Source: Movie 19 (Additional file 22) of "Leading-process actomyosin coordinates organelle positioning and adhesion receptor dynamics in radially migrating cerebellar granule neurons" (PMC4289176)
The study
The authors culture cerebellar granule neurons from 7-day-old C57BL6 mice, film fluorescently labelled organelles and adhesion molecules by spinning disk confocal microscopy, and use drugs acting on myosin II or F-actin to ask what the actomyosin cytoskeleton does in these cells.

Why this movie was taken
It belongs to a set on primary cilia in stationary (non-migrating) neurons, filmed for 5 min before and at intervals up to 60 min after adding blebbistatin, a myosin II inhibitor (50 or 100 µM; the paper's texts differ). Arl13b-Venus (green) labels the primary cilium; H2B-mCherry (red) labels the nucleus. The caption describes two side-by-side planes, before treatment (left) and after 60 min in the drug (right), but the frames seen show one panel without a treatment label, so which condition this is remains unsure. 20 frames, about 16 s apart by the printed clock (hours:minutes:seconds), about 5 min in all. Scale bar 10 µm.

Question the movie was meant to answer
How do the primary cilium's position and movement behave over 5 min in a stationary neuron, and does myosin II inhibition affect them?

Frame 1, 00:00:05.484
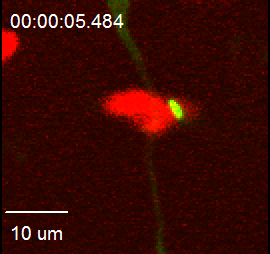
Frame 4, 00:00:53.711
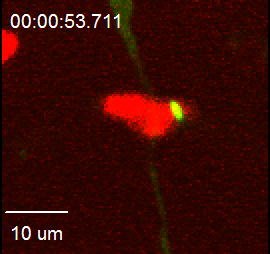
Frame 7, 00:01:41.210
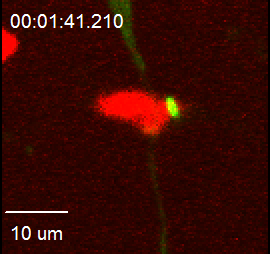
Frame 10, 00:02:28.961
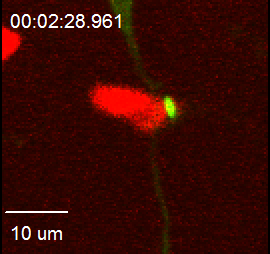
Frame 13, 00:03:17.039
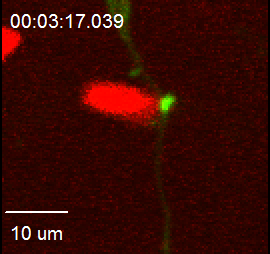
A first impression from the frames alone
Nucleus leaves the neurite axis sideways with the cilium trailing at the two-process junction, giving a T-shaped cell within 5 min. Seen: the nucleus first straddles the line of the two processes. By frame 20 it hangs to one side, 5-6 µm displaced, and both processes meet close to the cilium. The neighbouring nucleus shifts far less. Established: in development, granule neurons pass from a bipolar form along the parallel-fibre axis to perpendicular soma movement that leaves a T-shaped axon. The centrosome is often described ahead of the nucleus in migrating neurons. Inference: this 'stationary' cell may be starting or rehearsing perpendicular nuclear translocation, with the centrosome and cilium behind at the future branch point. Equally, the soma could simply be relaxing sideways. If the arrangement is common, advance along the processes is too narrow a test for 'stationary'.

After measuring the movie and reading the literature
Nucleus slides sideways off a neurite, cilium trailing
In one cultured cerebellar neuron classed as stationary, the nucleus slides about 6 µm sideways off a thin fibre within five minutes while its primary cilium lags near the fibre, but this single short movie cannot show whether the fibre is the cell's own or what the movement is for.

What cannot be tested comes first: the file has no membrane label, no z-stack and no later frames, so who owns the fibre, whether the soma tipped, and what happened next are all unknown.

The movement itself is real, in one cell. Over five minutes the nucleus shifts 5.95 µm, 5.2 µm of it perpendicular to the green fibre and 2.9 µm along it. Against a chord between the fibre above and below the soma, its centroid goes from -0.4 to -6.5 µm, fastest in frames 9-13 and flat from about frame 16. The cilium moves the same way but only 2.5 µm, so its distance from the nuclear centroid grows from 4.8 to 8.1 µm. Stage drift is not the cause: the lower limb moves 2.0 µm the opposite way, although about 0.5 µm of upward shift is shared with the neighbour. A nuclear lobe lying on the fibre fades as the nucleus passes, which suggests squeezing but does not prove it. The cilium's foreshortening and a 10% loss of nuclear area speak for some tipping.

One part of the description needs correcting. At first the two 'processes' look like a single line across the nucleus, about 3 µm from the cilium; they coincide only from about frame 11. The fibre is brighter than the soma rim and thickens away from the cell, so it may be a neighbour's. The nuclear apex along the lower limb, and the cilium staying near the fibre, argue that it is the cell's own. Without an answer, 'T-shaped cell' is not established.

The cell is probably untreated: cilium path, tilts and final nuclear shape resemble Fig 7B 'Pre', and cilium speed fits the pre-drug value better. That match needs a rescaled crop. The figure plots the cilium over one nucleus image, so the slide is not visible in print. The paper counts cells as migrating above two cell body lengths, so 6 µm passes as stationary. The rule is not direction-specific, which weakens the remark that the test is too narrow.

None of five other movies shows a sideways crossing, and only two show fibres well. In Movie 11 the cilium leads; here it trails. Granule-cell nuclei are already known to rotate, step backwards and be loosely tied to the centrosome. The sober reading is an ordinary short displacement beside a fibre; a developmental T-step is not excluded but unlikely (about 0.08).

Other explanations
1. Start of perpendicular translocation giving a T-shaped axon (first reader's idea): about 0.1. For: T-like final geometry, limbs meet near the cilium. Against: the cilium trails, whereas it leads in Movie 11; no leading process seen in the direction of travel; movement flattens from about frame 16; 0 of 5 other movies; needs hours of filming, not available.
2. Fibre belongs to another cell and the T is an accident of overlap: about 0.45 (about fibre ownership, so compatible with the best reading). For: line crosses the nucleus beside the cilium at first; limbs are 13-45 grey levels above background against 5-6 for the soma rim; it thickens away from the soma; the near limb moves opposite to the nucleus; fibres of several cells run past somata in Movie 11. Against: nuclear apex points along the lower limb in frames 1-10; cilium coincides with the fibre from about frame 11.
3. Passive tipping or rolling of the soma: about 0.25. For: cilium foreshortening, lobe loss, smaller projected area. Against: both nuclear ends translate about 5 µm. No z data to decide.
4. Stage drift or spliced frames: under 0.03 (parts move in opposite directions; clock runs evenly).

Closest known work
Nearest opened: PMC7080992 (review, read at passages): granule-cell nuclei rotate often and the centrosome moves dynamically around the nucleus (citing Umeshima 2007, Wu 2018). Same: nucleus and centrosome are loosely coupled. Left as new: only one example of a sideways exit from a fibre with the cilium lagging. 
PMC11310688 (read at passages): cultured granule-cell nuclei advance with frequent backward steps; same kind of short excursion, along processes. 
PMC4289176 (source, opened): cilium enters the leading process before the nucleus; here it lags, in a non-migrating cell. 
PMC5331215 (read at passages): two-stroke movement and tangential-to-radial switch; no such slide in the passages read. 
PMC9658458 (read at passages): reviews cilium dynamics in migrating neurons; granule cells only briefly. 
PMC2000450 (Umeshima 2007): could not be opened. 
The T-axon step is established knowledge; checks gave no open paper testing it at this scale.

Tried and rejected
Drift: rejected as the cause, since nucleus and near fibre move oppositely, though about 0.5 µm of upward shift is shared with the neighbour. Background phase correlation: discarded as noise. Fibre tracing through the cilium: unreliable in rows 95-120, so limbs above and below were used. Fibre ownership from ridge intensity over the nucleus: undecided because of cilium glare. Comparison with the paper's mean migrating soma speed of 0.009 µm/s: not pressed, frame intervals differ. Movie being the 60-min blebbistatin plane: disfavoured by Fig 7B and cilium speed.

